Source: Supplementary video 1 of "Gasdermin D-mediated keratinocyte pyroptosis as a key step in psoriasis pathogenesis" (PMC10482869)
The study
The authors ask whether gasdermin D, a protein that can form pores in cell membranes, has a role in skin keratinocytes in psoriasis. They use patient skin, mouse models of psoriasis-like dermatitis and cultured keratinocytes.

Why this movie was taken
It belongs to the cell culture part. Primary human epidermal keratinocytes (HEKs) are treated with M5, a mix of IL-17A, IL-22, oncostatin M, TNF-α and IL-1α (10 ng/mL each) meant to mimic the psoriatic immune environment; M5 treatment in the study lasts 24 h. Cells are in glass-bottom dishes and the videos were made on a DeltaVision Elite system. The picture is a single greyscale transmitted-light-type view with no visible fluorescent marker. The file opens with a title card, "M5-treated HEKs"; whether other title cards or segments follow is not known. The scale bar appears to read 15 µm. The small time print in the frame is not legible, so interval and duration are unknown.

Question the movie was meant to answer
Does the shape or surface of keratinocytes change during M5 treatment, and if so how, when and in which cells?

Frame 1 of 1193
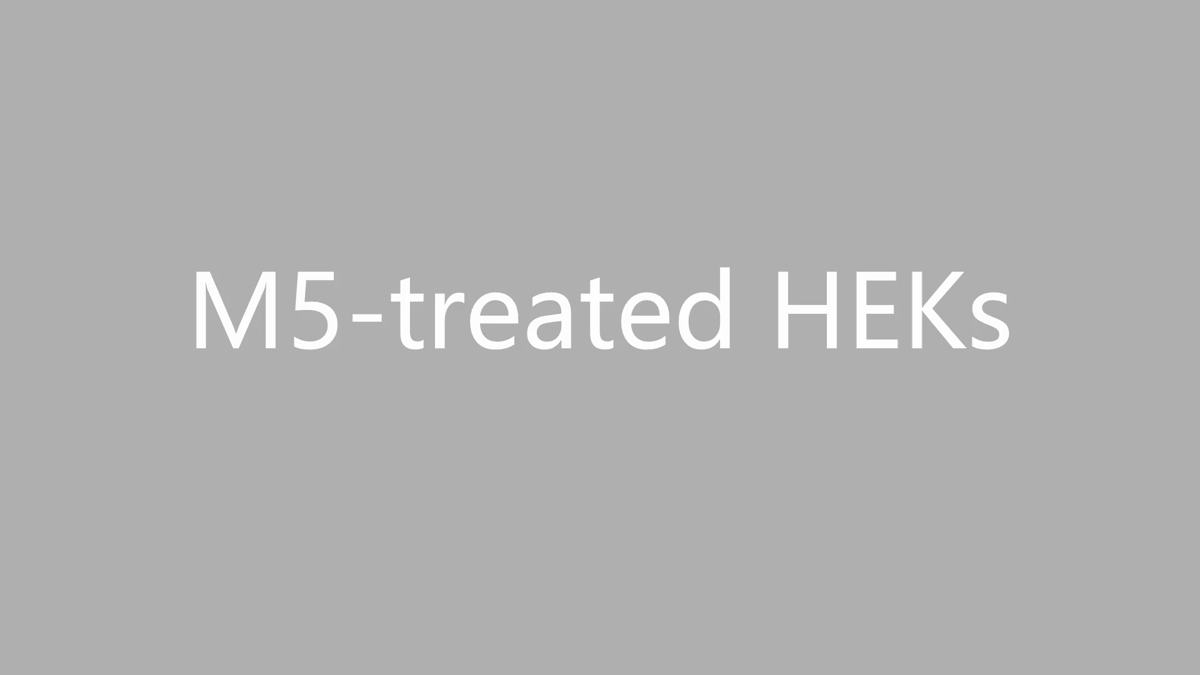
Primary human epidermal keratinocytes are the cells that build the skin's outer barrier. In culture they spread flat on the glass, held down by integrin adhesions and to one another by cadherin junctions and, once calcium is high enough, desmosomes, while keratin and cortical actin keep the membrane supported. They also act as immune sensors. The M5 cytokines engage their receptors and, from other work, drive NF-κB, MAPK and STAT3 signalling, so the cells make chemokines and antimicrobial peptides and shift away from normal differentiation, as in a psoriatic plaque.

The experiment asks whether this environment also damages the keratinocytes themselves. Gasdermin D is normally autoinhibited; in other cells, inflammatory caspases cut it and its N-terminal fragment forms plasma-membrane pores. Ions and water then enter, and the cell may swell, balloon and lyse, unless ESCRT-dependent repair removes the pores. Apoptosis would more typically shrink the cell and give many small, dynamic blebs, and mitotic rounding can be mistaken for either. Without a marker, shape alone cannot prove gasdermin D pores.

The cells' present state is unknown: this frame is only the title card, "M5-treated HEKs", which gives the condition but shows no keratinocyte, so neither health nor time in cytokine can be judged yet.

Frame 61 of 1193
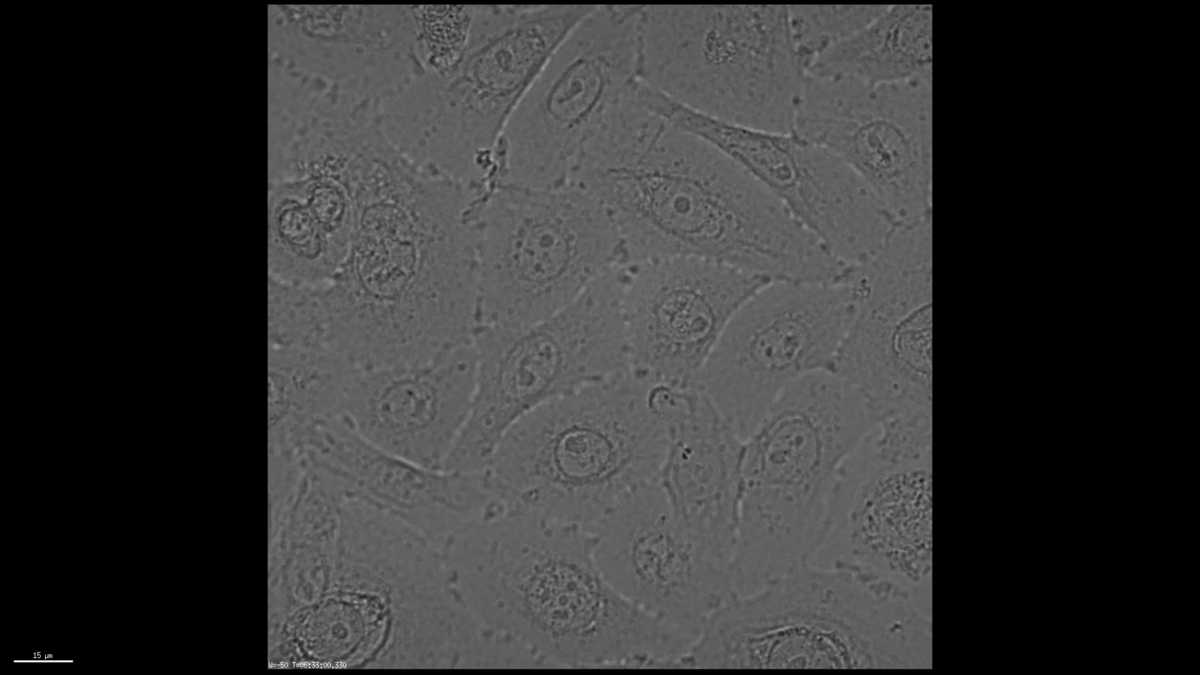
The keratinocytes are working as a largely intact, adherent sheet: most are spread thin, meet their neighbours along continuous borders and keep a smooth oval nucleus with clear nucleoli. That argues against widespread lysis so far, because a lysed cell would lose its cytoplasmic contrast and its nucleus would condense or fade. Cytokine signalling may already be running, but it need not change shape at first. Small granules, probably mitochondria, lysosomes and other vesicles, gather around many nuclei, and the beaded borders probably reflect junctions and small overlapping protrusions.

The cells are not uniform. A few have coarse, granular centres, which could mean stress, differentiation or simply greater thickness. One cell holds two compact round bodies, each roughly 10 µm across; these could be paired nuclei after division, engulfed material or a dying cell. No cell shows a clear large membrane balloon. This is the first view of cells, so it sets a starting point, not a response to M5.

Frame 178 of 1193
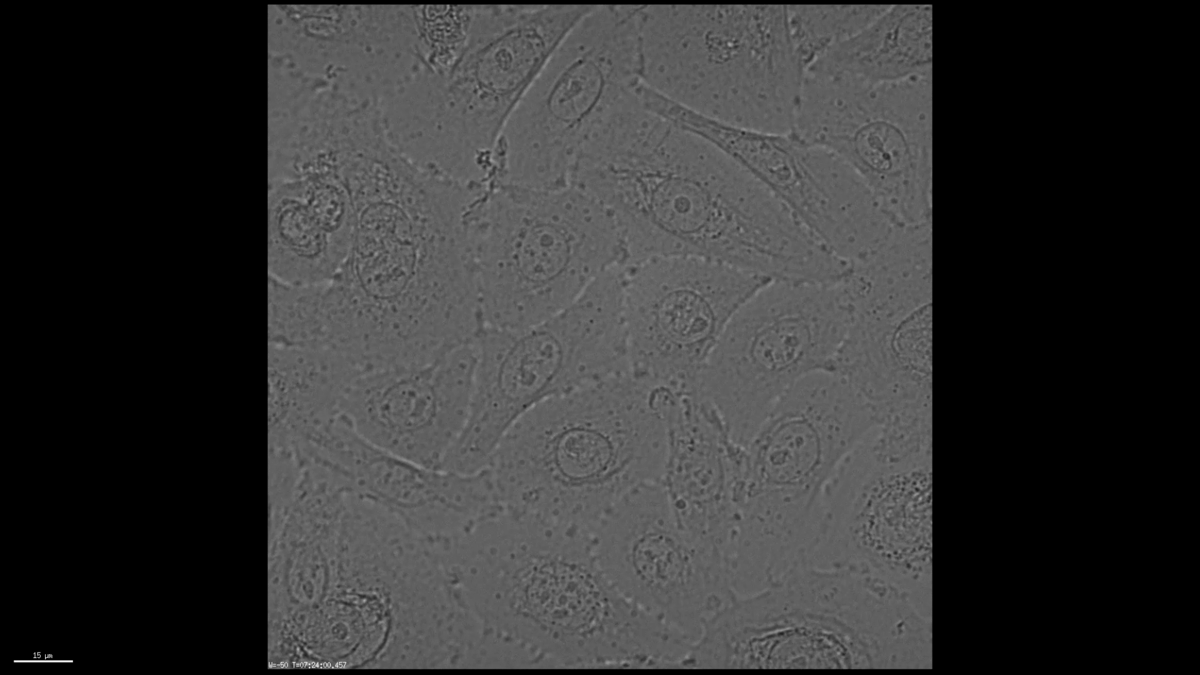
One keratinocyte is already losing its hold on a neighbour while the rest of the sheet stays intact. Over about 52 minutes by the clock (06:33 to 07:25), the narrow cell with a curled end lets go of the cell beside it: their shared border, nearly continuous at first, breaks into coarse beads, and by the end a dark rounded body about 2.5 µm across stands at its lower margin. Loss of cadherin and desmosome contacts, or contraction of the actin cortex, would pull a margin apart like this; ordinary junction remodelling can begin similarly. The body is dark, so it probably still holds concentrated cytoplasm, and swelling with water is not yet evident.

Fine granules sharpen in many cells at once, within a single image at 07:21. That is a change of focal plane, not organelle build-up.

Elsewhere the same neighbours meet along nearly the same borders, nuclei keep their oval outlines and nucleoli, and no cell balloons or loses its contents. The two compact round bodies persist without swelling or fragmenting, which leaves their identity open.

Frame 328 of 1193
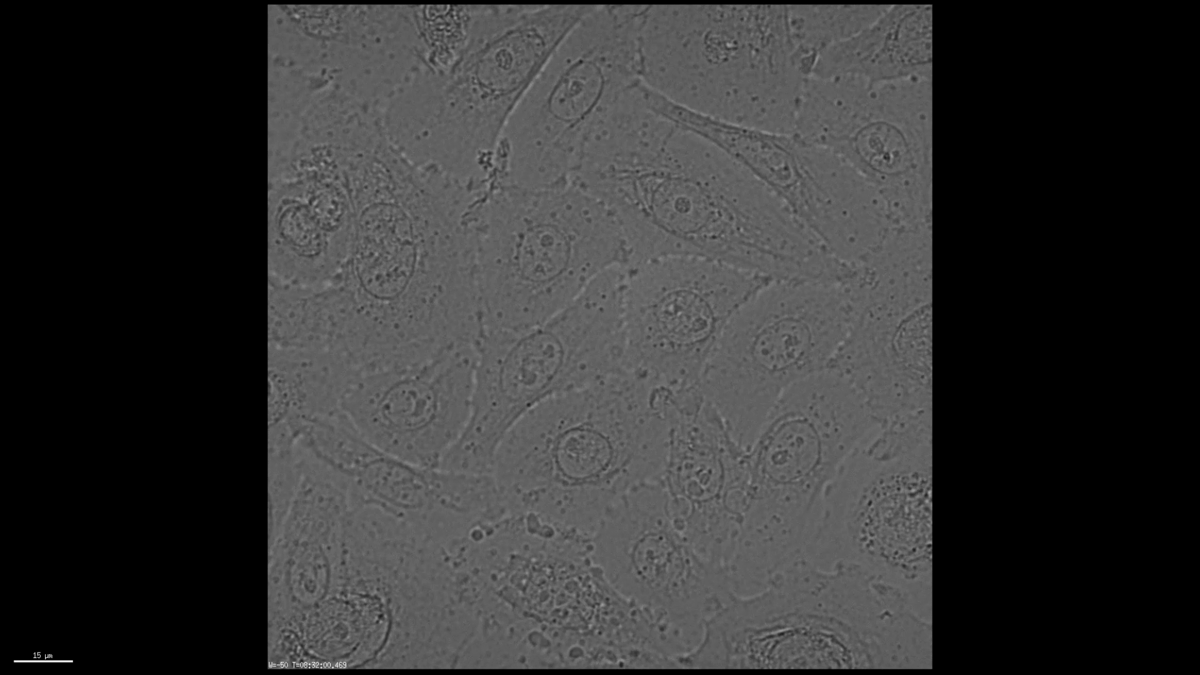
Two keratinocytes are now losing control of their membranes, and the narrow cell with the curled end leads. By about 07:34 on the clock it carries four dark, rounded bodies 3-4 µm across, at its lower end and beside the curl. They stay in place, and most slowly widen and turn paler; by the end (08:32) the one at its lower left is a smooth, pale sphere about 6 µm across. These are probably blebs, formed where membrane separates from the actin cortex, that first hold cytoplasm and then take on water.

A neighbour near the lower edge, already one of the coarse, granular cells, follows. Bright vesicle-like granules appear around its nucleus, beads collect along its upper border from mid-interval, and late on some become dark bodies 3-4 µm across, the border turns scalloped and the centre looks vacuolated. Gasdermin D pores could cause both sequences through calcium and water entry, but early apoptosis or another stress could too, and lysis is not shown.

Other cells under the same M5 keep clear nuclei and borders, so the response is cell by cell.

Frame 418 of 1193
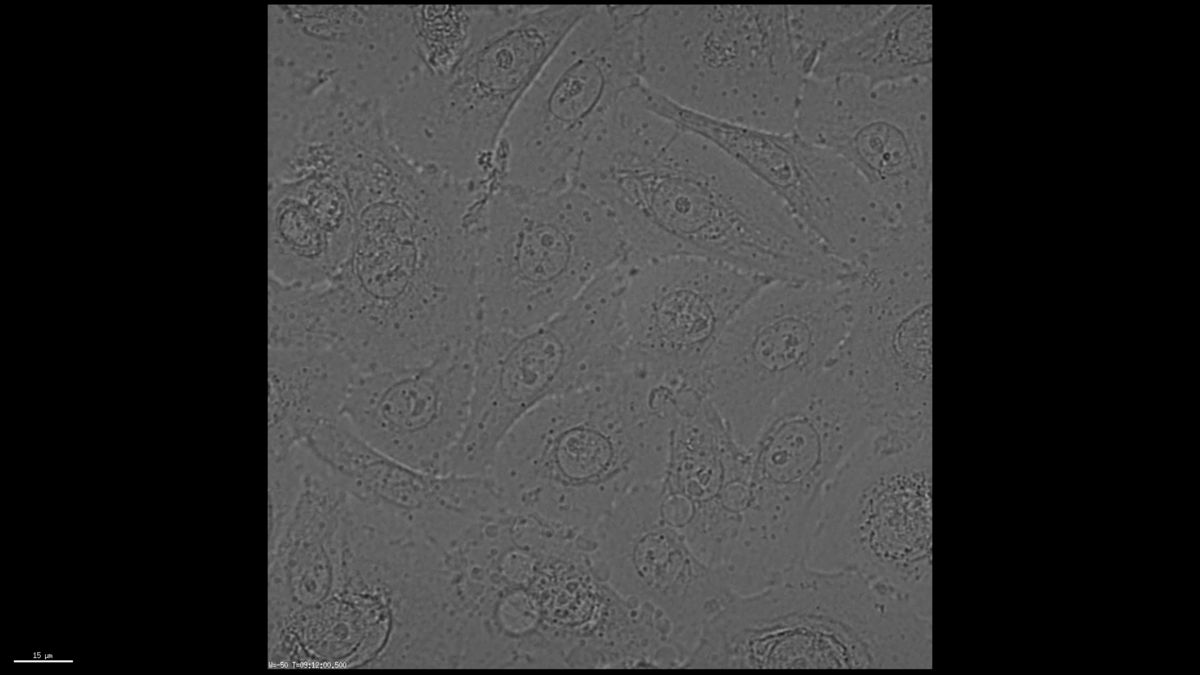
Two keratinocytes are now ballooning, pointing to membrane coming off its actin support and filling with water-rich fluid. The narrow cell with the curled end is ahead: its two lower spheres become smooth and pale and widen to about 7.5 µm each, and the body beside the curl turns from dark to pale. The lower granular cell follows: its dark edge beads turn pale, and from early in the interval two balloons swell beside its centre, the larger reaching about 11 µm, while its granular contents draw into a smaller mass.

The pale interiors suggest dilute contents with few organelles, and focus is an unlikely cause because nearby nuclei stay sharp. Large, persistent balloons fit pore-driven swelling better than the small, dynamic blebs of classical apoptosis. They do not single out gasdermin D: in some cell types its pores flatten the cell with little swelling, which is more typical of necroptosis (PMC5752838). Secondary necrosis could look the same too, and membrane rupture is not shown.

Most neighbours keep clear nuclei and borders, so cells in the same M5 bath still differ in fate.

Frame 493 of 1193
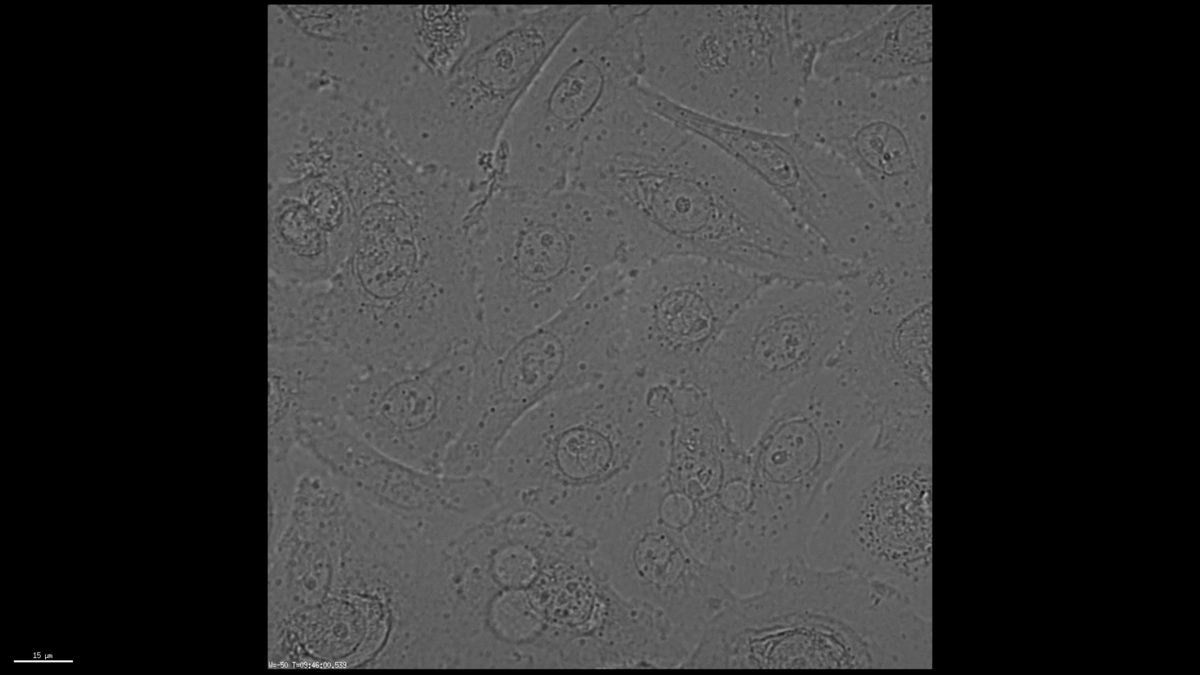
The two injured keratinocytes keep taking on fluid, but slowly and without bursting. Over about 34 minutes by the clock, the lower granular cell's larger balloon widens from about 11 to 13 µm and the smaller from about 8.5 to 10.5 µm, and the fainter third sphere beside them becomes clearer. The narrow cell's lower left sphere gains less than 1 µm, and the one beside its curled end becomes more distinct. A classical apoptotic bleb extends and retracts far faster.

The balloons stay smooth, pale and in place, so actin is probably not rebuilding beneath them to pull them back. Trapped large molecules may draw in water while ions leak through pores or failing pumps; the slow pace could mean limited permeability, limited membrane supply or partial repair. Pyroptotic macrophages hold such balloons when the rupture protein NINJ1 is missing (PMC9754625), so persistence is compatible with gasdermin D, but necroptosis and secondary necrosis are not excluded.

No balloon collapses, the lower cell keeps its granular centre, and most neighbours retain clear nuclei and borders: swelling has progressed without evidently spreading.

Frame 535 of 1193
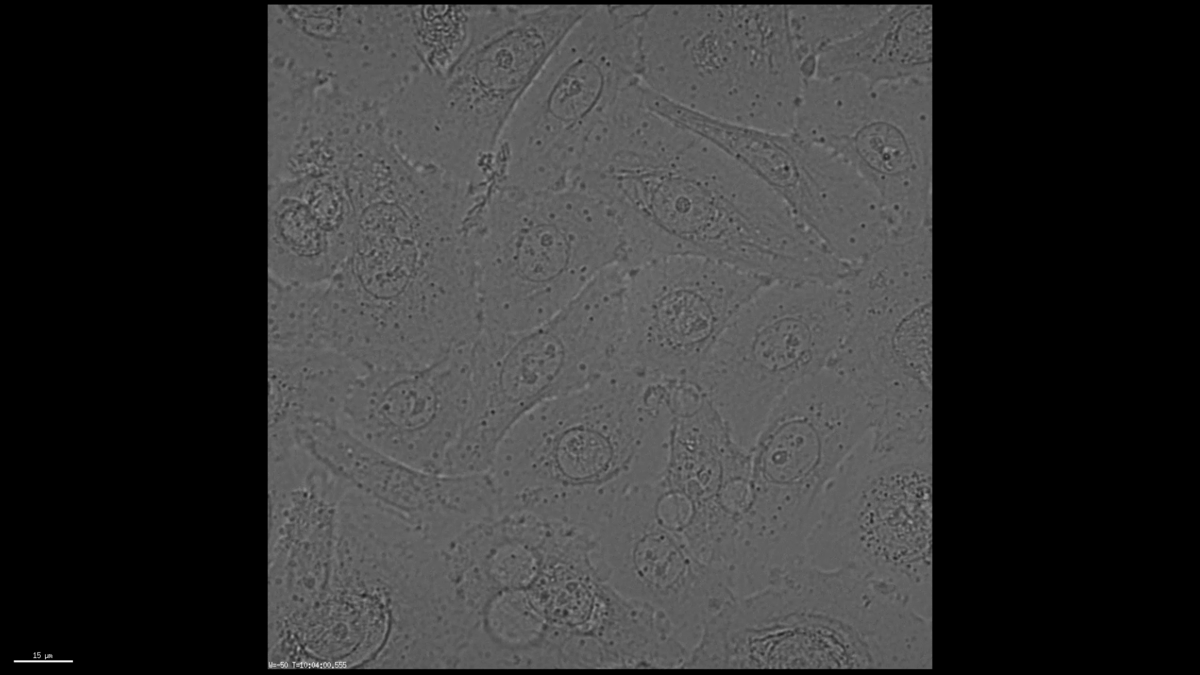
A third keratinocyte may now be losing control of its interior and edge. In the elongated cell at the lower left, granules become coarser and crowd its body, partly hiding a nucleus that was clear before. Its beaded upper tip then turns blunt and ragged, with a faint pale outline ahead of it late in the interval. This resembles the lower granular cell before it ballooned, and probably reflects organelle crowding as the cytoskeleton withdraws from the margin. However, a change in cell thickness or ordinary retraction could look similar, and it has no clear balloon yet.

The two established cases still swell, very slowly. Over about 18 minutes by the clock, the lower granular cell's larger balloon gains only about 0.5 µm and the narrow cell's lower left sphere about as much. Water entry is therefore only slightly ahead of membrane tension, or permeability is low. The balloons neither burst nor retract, so rupture remains unshown. Most neighbours keep distinct nuclei and continuous borders.

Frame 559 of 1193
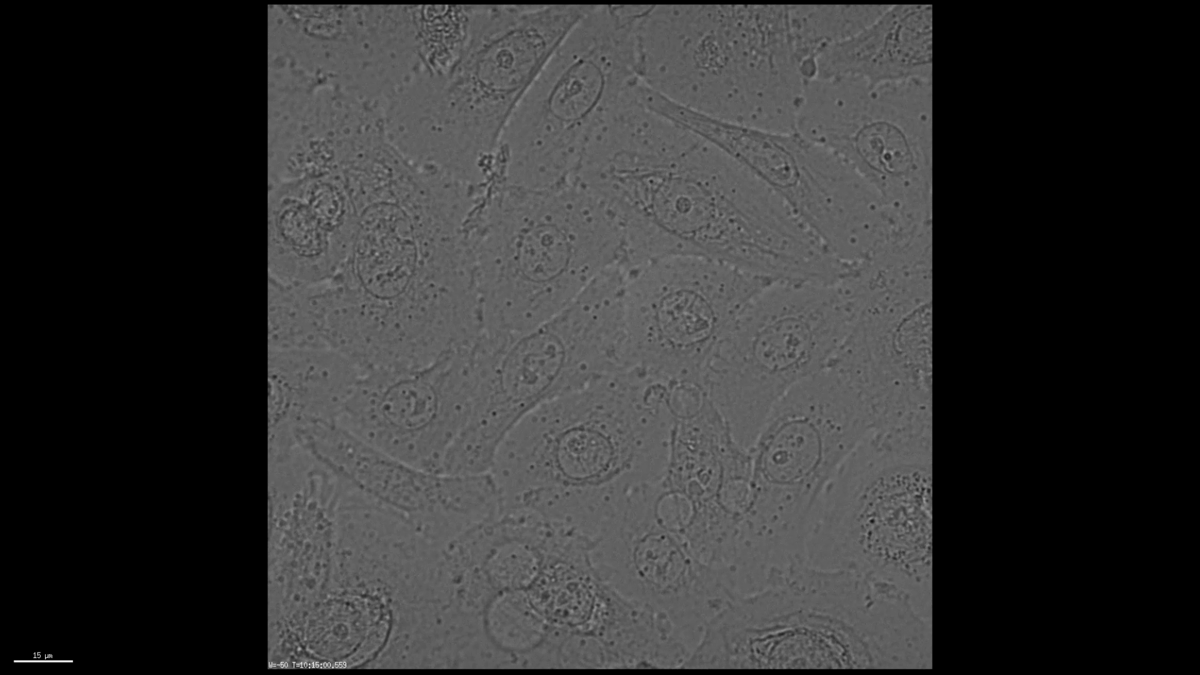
The third keratinocyte is still disorganised at its edge, but it has not moved into ballooning. Over about 11 minutes by the clock, its coarse granules stay crowded along the body, and pale, finger-like outlines remain just ahead of its blunt upper tip. These are probably thin membrane or retraction fibres left attached to the glass as the margin withdraws, or shallow blebs beginning to lift. With no smooth sphere and no loss of contents, this remains suspected injury; ordinary retraction could still explain it.

The two ballooned cells keep filling. The lower granular cell's larger balloon widens by about 1 µm, to about 14.5 µm, so water entry still exceeds what the membrane resists; the narrow cell's spheres scarcely change. The lower cell also keeps its granular centre, which argues against complete emptying, although an intact outline cannot exclude pores too small to see. Most neighbours keep clear nuclei and borders, so there is no sign of rapid spread from cell to cell.

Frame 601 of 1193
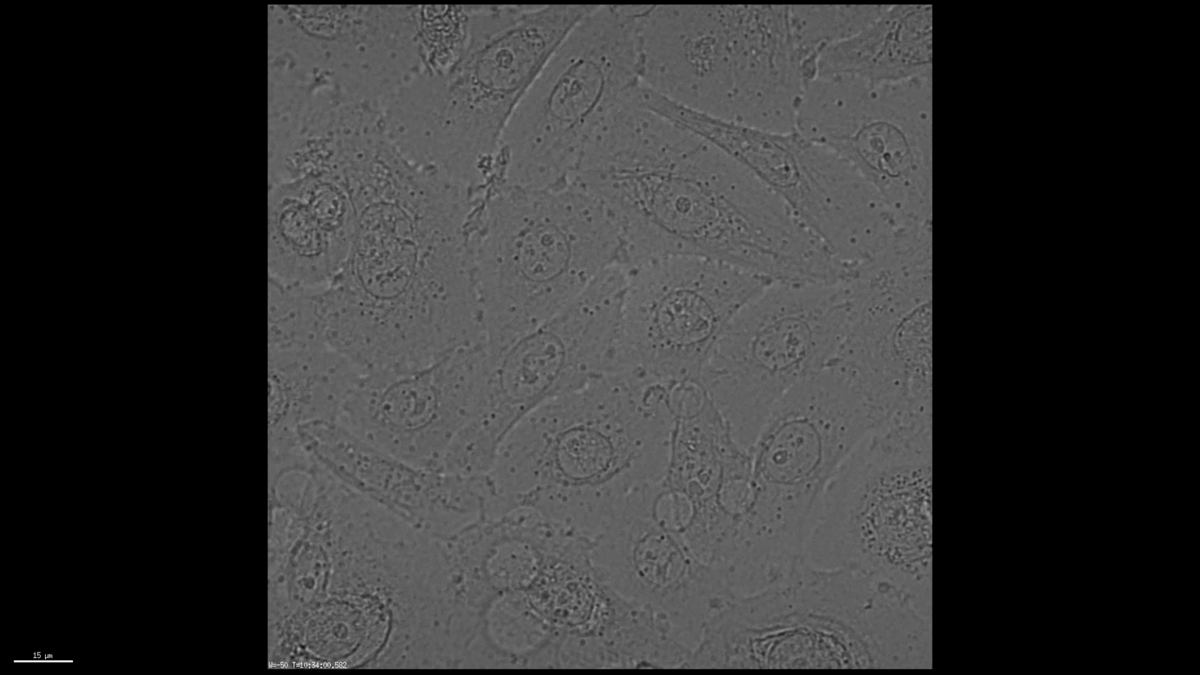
The third keratinocyte has now crossed into ballooning, so ordinary retraction no longer explains its ragged edge. Its crowded granules and finger-like outlines persist for the first several minutes; by about 10:22 three spheres, the one at the tip roughly 5 µm across, appear at the upper tip and along the outer side. The tip sphere reaches about 7.5 µm some five minutes later and about 10 µm by the end, turning paler as it grows.

The long lead-up and abrupt onset suggest a threshold: probably the weakened cortex and its membrane attachments give way, and fluid pressure lifts the membrane where it is least supported. As the balloons grow, the granules thin out and the nucleus shows again as an oval with darker clumps, perhaps condensing chromatin or simply thinner cytoplasm above it.

This cell repeats the lower granular cell's sequence of disorganised edge, then balloons, but with faster swelling. That fits gasdermin D pores but does not identify them. The lower cell's larger balloon meanwhile widens from about 14.5 to 16 µm, no balloon visibly ruptures, and most neighbours keep clear nuclei.

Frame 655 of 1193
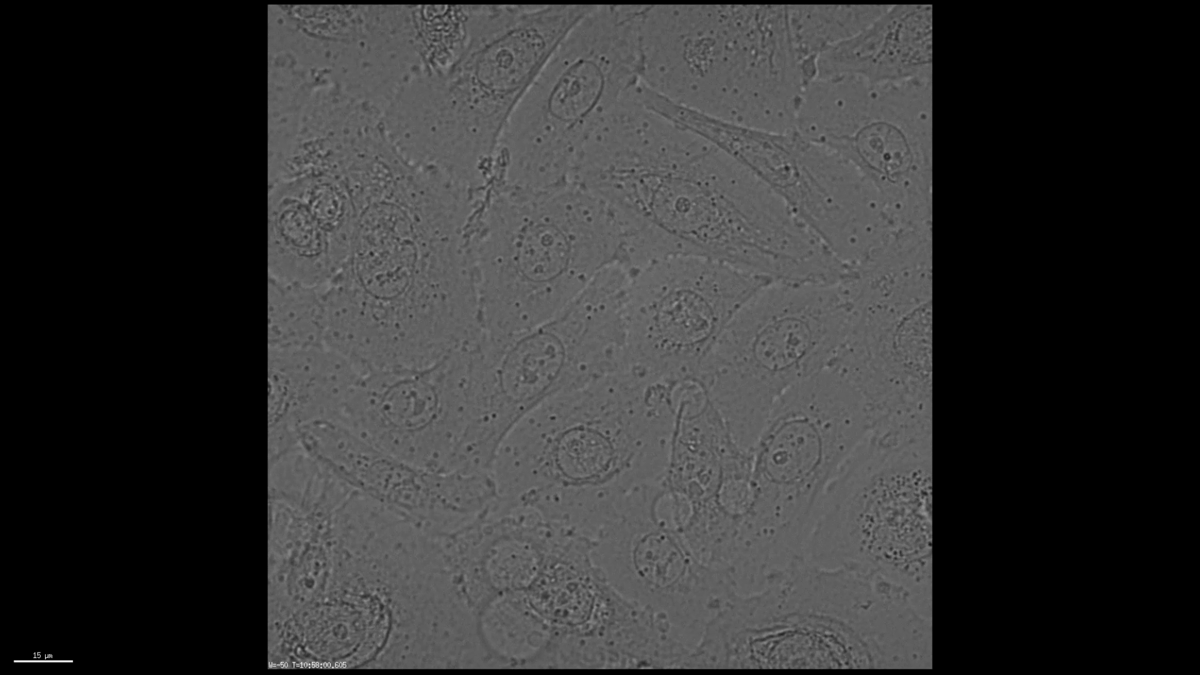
The third keratinocyte's tip balloon keeps filling and fading; it does not visibly burst. Over about 24 minutes by the clock it widens from about 10 to 13 µm while its outline grows steadily fainter, and a low-contrast dome can still be traced near the end. The side spheres fade into a pale, patchy margin. Fading during growth probably means the contents are approaching the medium in composition, as proteins dilute or leak out, although the dome may also be rising out of focus; nearby nuclei stay sharp. In other cells, NINJ1 drives rupture after gasdermin D pores form and releases large proteins, but no leakage is measured here.

Beneath the dome the nucleus stays a distinct oval with dark clumps, and straight fibres remain ahead of the cell's tip, probably retraction fibres attached to the glass.

The lower granular cell's larger balloon widens from about 16 to 17 µm: water entry still slightly exceeds what the membrane resists. The narrow cell's spheres change little. Most neighbours keep clear nuclei and borders.

